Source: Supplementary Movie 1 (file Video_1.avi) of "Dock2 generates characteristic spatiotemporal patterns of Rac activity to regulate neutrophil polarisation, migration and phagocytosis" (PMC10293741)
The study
Rac is a small GTPase that controls the actin cytoskeleton and is switched on by proteins called Rac-GEFs. The authors crossed mice carrying a Rac activity reporter (Raichu-Rac FRET) with mice lacking particular Rac-GEFs, and compared Rac activity and behaviour in their neutrophils.

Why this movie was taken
It compares live bone marrow neutrophils settling on plain glass at 37°C, with no added chemoattractant. Three panels side by side: wild type (left), Dock2–/– (middle), Prex1–/– Vav1–/– (right). Imaging is ratiometric TIRF-FRET, so only the basal cell surface touching or very near the glass is seen. Colour is the YFP/CFP FRET ratio: white/red is high Rac activity, blue is low; black is background. Filming starts at first contact with the glass, one frame every 5 s for 10 min (120 frames). No clock or scale bar is visible in the frames supplied.

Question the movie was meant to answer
How do Rac activity at the basal surface and the shape and position of the cell change over time, and do the three genotypes differ?

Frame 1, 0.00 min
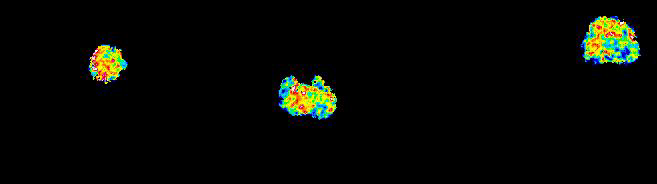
Each of these three neutrophils has just put its underside onto glass, and Rac is already active in all three contacts. Neutrophils generally attach through adhesion receptors, notably β2 integrins, whose signals recruit Rac-GEFs. These load Rac with GTP, and Rac-GTP drives WAVE and Arp2/3 to build the branched actin that spreads the cell and pushes out a leading edge. Dock2, P-Rex1 and Vav1 are different routes to this step: in other work, P-Rex1 responds to PIP3 and Gβγ, and Vav1 to tyrosine phosphorylation. With no chemoattractant added, the experiment asks which GEFs sustain Rac activity, spreading and movement during adhesion itself.

The wild-type cell has a small, nearly round footprint, as expected of early attachment, with high Rac activity across most of it and the highest along one margin. The Dock2–/– contact is larger, with two short lobes where activity is lower than in the body. The Prex1–/– Vav1–/– contact is also broad, dome-shaped, with more activity toward its curved side than its straight side, perhaps an early polarity. So neither mutant lacks Rac activity at contact. Pixel-scale mottling and thin-edge ratios are partly noise, and one cell per genotype at one instant cannot establish a difference.

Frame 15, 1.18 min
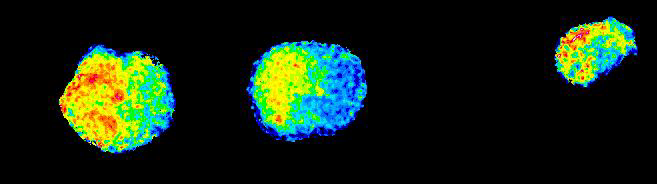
The wild-type and Dock2–/– neutrophils are spreading rapidly, their footprints growing about ninefold and fivefold. Branched actin probably pushes the membrane outward until tension and limited spare membrane resist. The Dock2–/– cell spreads at a nearly constant rate and then stops by about 1.1 minutes, whereas the wild-type cell is fastest in the first half-minute, slows to under half that rate by about 0.9 minutes, and then speeds up again at the end. In wild type, overall Rac activity starts high and holds rather than climbing, while very high patches appear at one margin and, later, inside the contact, and fade by the end. This suggests local, transient GEF activity, perhaps from adhesion signalling, then GTP hydrolysis outpacing it. The Dock2–/– cell spreads at first just as fast, yet its Rac activity falls steadily, mostly in one half, so extensive spreading does not require sustained high basal Rac.

The Prex1–/– Vav1–/– cell enlarges slowly, by about three-quarters. It pushes out at one end of its dome, next to the most active stretch of its margin, while the straight side hollows inward, strengthening the earlier suggestion of polarity; whether it is truly crawling is unclear. All three activity gradients face roughly the same way, so uneven illumination or channel registration may contribute.

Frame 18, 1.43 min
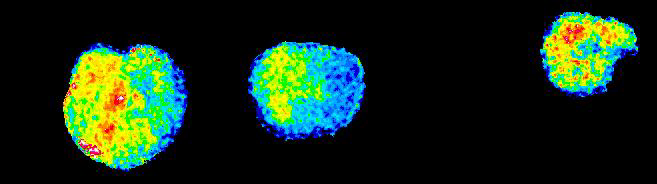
The Prex1–/– Vav1–/– neutrophil has begun to spread in earnest, its contact growing by about half in 15 seconds. Its rounded body pushes outward over much of its perimeter while the far tip stays in place, perhaps anchored by adhesion. The hollow between tip and body deepens, mainly because the body bulges beside it. Rac activity stays high and rises in the arm leading to the tip, so Dock2 or another GEF can probably support Rac activity and spreading without P-Rex1 and Vav1, though later in this cell.

The wild-type cell is in a second wave of spreading at least as fast as its first, adding about a third to its contact, chiefly on its low-activity side, while the pointed, high-activity margin flattens and draws in slightly. Its overall activity eases as it does so. Basal Rac activity therefore does not simply mark where or when the edge advances, although ratios at thin edges are unreliable. Two interior foci persist, and a very high marginal patch appears only at the end.

The Dock2–/– footprint has stopped growing and shrinks by a few per cent as Rac activity declines further in its more active half, suggesting that spreading has stalled and that Dock2 may help sustain Rac-GTP.

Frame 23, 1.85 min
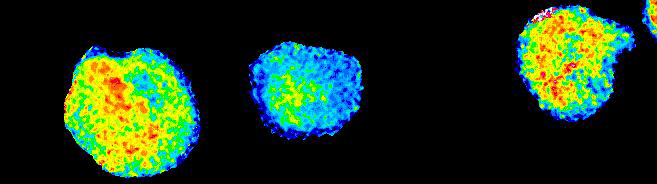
The Prex1–/– Vav1–/– neutrophil is now spreading at its fastest, its contact growing by about two-thirds in 25 seconds, mainly on the side away from its stationary tip. Rac activity stays high throughout the enlarging body, with a persistent interior focus and a late, very high patch at the margin, while the arm loses activity, so its earlier rise was transient. Remaining GEFs, probably including Dock2, can therefore support both vigorous spreading and Rac-GTP. A neighbouring cell is also appearing at the edge of this panel, its contact growing more active as it enters.

The wild-type cell completes its second wave of spreading, almost all of it by about 1.6 minutes and on its formerly low-activity side, and its contact then levels off. Rac activity rises on that side as growth ends, until much of the contact is active. The very high marginal patch was brief.

The Dock2–/– cell loses a little area, and its remaining activity weakens into an off-centre interior zone, consistent with poor Rac-GTP maintenance without Dock2. The gradients have weakened but still face broadly the same way in the three cells, so a fixed imaging bias may contribute to them; it would not explain why the overall levels have separated.

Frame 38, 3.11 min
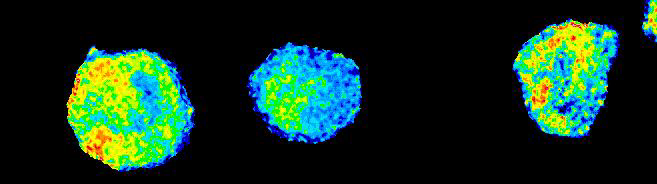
The Prex1–/– Vav1–/– neutrophil goes from net spreading to remodelling its contact. In the first 25 seconds one side advances while the opposite margin draws back, so the footprint shifts sideways. Both edges then largely stop, and the tip is slowly drawn in, leaving a compact wedge. The withdrawing margin includes the one that had carried the very high patch, again separating local Rac activity from advance. Activity falls broadly, leaving a focus along one flank, an active strip near the broad end and a low interior. Rac-GTP is probably being hydrolysed faster than the remaining GEFs replace it, though loss of close membrane contact could alter the signal.

The wild-type cell has stopped expanding and shrinks slightly. The half that had recently become active loses Rac activity again, and a new focus rises late near the opposite margin, suggesting local reactivation.

The Dock2–/– contact barely changes: it stays spread with only its weak off-centre zone, so holding a footprint appears to need little basal Rac-GTP.

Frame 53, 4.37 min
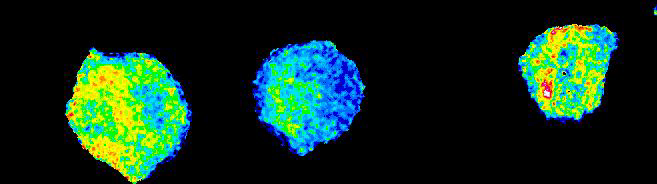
The Prex1–/– Vav1–/– neutrophil is retracting steadily at its narrow end while its broad end holds nearly still, so the contact shrinks without crawling forward. Rac activity nevertheless rebounds: the low interior partly fills in, and the persistent flank focus intensifies late. My suggestion that hydrolysis was outpacing the remaining GEFs therefore held only briefly. Dock2 probably contributes to this reactivation. Signal-free pinholes appear inside the contact, perhaps membrane lifting from the glass, and weak signal could exaggerate the extreme focus.

The wild-type cell, after its marginal focus fades, pushes out a pointed protrusion nearby from about 3.9 minutes, with moderately high Rac activity, while the adjoining margin straightens. This fits local Rac-driven actin growth, though the order cannot prove cause.

The Dock2–/– cell also remodels its edge: a small side lobe extends and withdraws, then a low-activity point emerges elsewhere. Its basal Rac activity falls further, so modest protrusion persists despite little detectable Rac-GTP beneath it.

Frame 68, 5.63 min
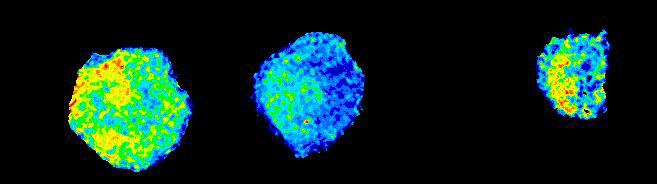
The Prex1–/– Vav1–/– neutrophil keeps losing contact, but the site of withdrawal has changed: its curved flank and broad end now draw in, fastest before about 5 minutes, while the formerly retracting narrow end largely holds. Late on, the straight side hollows inward, leaving a half-moon. Rac activity fades at the broad end and beside this hollow but persists along the flank, where the extreme focus disperses into a broader band. Because that flank retreated, Rac-GTP there is not enough to hold the edge, and contraction or weakened adhesion probably outweighs it. Enlarging low-activity and signal-free areas beside the hollow suggest membrane lifting off.

The wild-type cell slowly pulls in its pointed protrusion. A highly active corner advances and then retreats by about 5.2 minutes, yet the margin there stays active, so Rac activity outlasts protrusion.

The Dock2–/– cell steadily advances a broad, low-activity lobe, slightly enlarging its contact. Slow protrusion can therefore continue with little detectable basal Rac-GTP.

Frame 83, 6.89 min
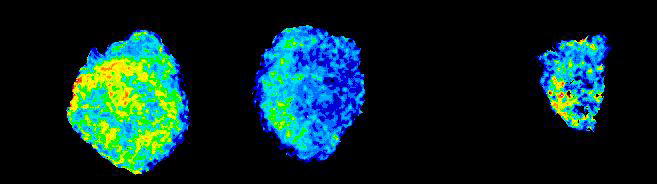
The wild-type neutrophil pushes out a new, broad lobe, fastest before about 6.2 minutes and essentially stalled by 6.5. The advancing rim starts at low to moderate Rac activity, ahead of a highly active band. Activity then fills the lobe as it extends and fades once it stops, while the band stays active at its base. This is the clearest coupling of Rac-GTP to protrusion so far in this cell, probably through local actin assembly, although the lobe holds most of its extent after its activity falls. The opposite margin also extends a small point.

The Dock2–/– neutrophil is slowly spreading again: its contact grows by about a seventh, mainly across one broad shoulder late on, and now exceeds the size at which its first spreading stalled. Activity falls in its centre, leaving a weak zone nearer one side, so this renewed growth comes without a detectable basal Rac burst.

The Prex1–/– Vav1–/– cell remodels from a half-moon into a wedge. From about 5.8 to 6.4 minutes its narrow end and the adjoining corner of the active flank push out, the corner's rim at low to moderate activity; the corner and flank then draw back in while the narrow end largely holds. The active band shrinks to a small residue, so the rebound is again fading, but multiplying signal-free holes suggest poorer membrane contact and make ratios there less reliable.

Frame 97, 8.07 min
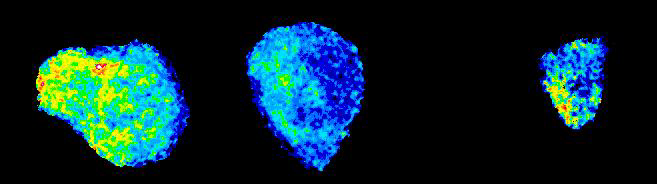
The wild-type neutrophil is becoming polarised, pushing a rounded lobe from the margin that was already highly active, slowly until about 7.5 minutes and then faster. Here Rac-GTP precedes advance and fills the growing lobe, fitting Rac-driven actin growth. That margin had been active for over a minute, however, so another condition, perhaps lower tension, probably sets when it moves. The earlier lobe slowly withdraws with a low-activity rim, and the far half loses activity without retracting, so the cell elongates rather than crawls. A very high focus appears last at the new lobe's base.

The Dock2–/– cell becomes teardrop-shaped, extending a tapered tip and rounding its broad end while activity stays weak and falls lower on one side. It can therefore take an asymmetric shape without strong basal Rac activity.

The Prex1–/– Vav1–/– cell briefly reactivates its flank around 7.3–7.5 minutes, so my reading of a fading rebound was premature. No sustained protrusion follows; its fine projections withdraw and most signal-free holes close, perhaps as membrane regains contact.

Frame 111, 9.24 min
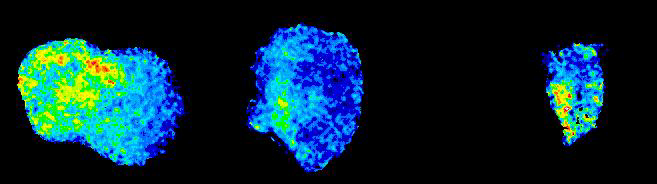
The wild-type neutrophil consolidates its polarity. Its new lobe advances steadily until about 9.1 minutes and widens, while the opposite end draws back only slightly, so the cell is still mainly elongating, with a waist between two lobes. Rac activity increasingly separates along this axis, staying high in the lobe and falling in the far half. The very high focus holds its place on the glass as the front moves on. Activity at the front margin dips around 8.5 minutes without stopping advance, so Rac-GTP probably sustains actin growth across the lobe rather than setting each step.

The Dock2–/– cell draws in one shoulder, then rapidly pushes out a small lobe after 8.8 minutes, beside its weak active zone, which brightens slightly. Other GEFs may supply this modest local Rac-GTP.

The Prex1–/– Vav1–/– flank quietens until about 8.7 minutes, then reactivates as the narrow end abruptly extends. The extension appears ragged before filling in, so overhanging membrane touching down could explain it as well as protrusion.

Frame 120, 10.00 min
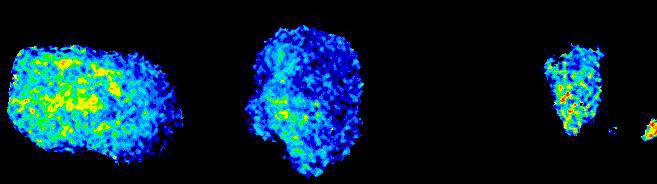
The wild-type neutrophil keeps elongating: its front pauses, then surges after about 9.6 minutes. One flank of the front lobe draws in, the other widens and the waist fills, while the far end loses a thin, ragged strip of contact that roughly offsets the gain in front. That end has still moved little compared with the front, so the cell has not moved as a whole. The front rim stays at low to moderate Rac activity during the surge and the high focus weakens. Activity remains higher in the front half, again suggesting that Rac-GTP supports growth across the lobe rather than timing each advance.

The Dock2–/– cell broadens its small lobe and fills the notch beside its tip, with only weak, local activity; its contact is now at its largest.

The Prex1–/– Vav1–/– cell reactivates strongly until about 9.6 minutes, pinholes closing, yet its narrow end draws in before activity falls. A neighbour touches down and soon shows high activity, so a fresh contact can still give a high ratio this late. Late speckling in all cells suggests weakening signal, possibly bleaching of membrane that has been lit throughout.

Across these single cells, Dock2 loss best matches persistently low Rac activity but not failed spreading; P-Rex1/Vav1 loss matches delayed, poorly maintained spreading despite Rac-GTP bursts.

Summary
Neutrophils settling on glass probably signal through adhesion receptors to Rac-GEFs, whose Rac-GTP drives branched actin. All three contacts began with substantial Rac activity (0.00 min). The wild-type cell spread in two waves, from contact and again from about 1.1 min, reached an early maximum at about 1.8 min while broadly active, then drew in by roughly a sixth and made short-lived protrusions. From about 7 min it polarised, extending an active lobe while the far half lost activity but mostly stayed attached, so it elongated rather than translocated.

The Dock2–/– cell spread about fivefold, then stalled by about 1.1 min. Its Rac activity fell to a weak off-centre zone and kept declining, yet from about 2.6 min its contact slowly grew again, by about half by 10.00 min, becoming a teardrop by 8.07 min.

The Prex1–/– Vav1–/– cell spread late, mainly at 1.2–2 min, with high Rac activity. It then lost about two-thirds of its peak contact despite repeated Rac bursts along one flank, ending as a narrow wedge. GEF input, GTP hydrolysis, adhesion and contraction probably together determine these outcomes.

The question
The movie answers the question partly. Changes within each cell are clear. Wild type keeps intermediate to high Rac activity longest, falling late and mostly away from its front, and spreads widely and polarises (1.85, 8.07 and 10.00 min). The Dock2–/– cell has the lowest basal activity from 1.85 min through most of the movie but remains spread, with little net displacement. The Prex1–/– Vav1–/– cell has activity comparable to wild type at 1.85 min and strong foci at 4.37 and 8.07 min, but a much smaller contact later. In other work on integrin ligands with chemoattractant, basal Rac activity was reduced without Dock2 and normal or reduced without P-Rex1 and Vav1 [PMC10703174], and Dock2–/– neutrophils keep β2-integrin adhesion [PMC6321979].

Genotype differences are only suggested here, because each is represented by one main cell, although the legend calls the movie representative of six to eight experiments. Ratios drift down in all three cells, and also in the wild-type cell of the paper's chemotaxis movie, so bleaching may contribute; the early Dock2–/– fall is much faster than in wild type beside it. Noisy edges and membrane lifting may affect the ratios, all three cells are usually more active on broadly the same side, and TIRF cannot see Rac elsewhere in the cell.

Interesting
1. The wild-type cell's second wave of spreading (1.2–1.6 min) came as overall activity eased and was mainly on its less active side; later its margin was highly active for over a minute before its lobe advanced. Rac-GTP may permit growth while tension or adhesion sets timing. Confidence is moderate, since rim ratios are unreliable. Photoactivatable Rac combined with tension and actin imaging could test this.

2. The Dock2–/– cell enlarged its contact by about half after 2.6 min with little basal Rac-GTP. Adhesions, other GTPases, passive flattening or Rac below detection could suffice. The observation is firm for this cell, the explanation speculative. Acute Rac inhibition after spreading, with integrin imaging, would help.

3. The Prex1–/– Vav1–/– contact shifted almost wholly off its initial site by spreading to one side (1.85 min) and then withdrawing elsewhere, while an active flank retreated. Contraction or weak adhesion may override Rac. The shift is clear, but the cause is uncertain because TIRF cannot distinguish contact relocation from whole-cell movement. Combined TIRF and volumetric imaging, with myosin inhibition, could separate these.

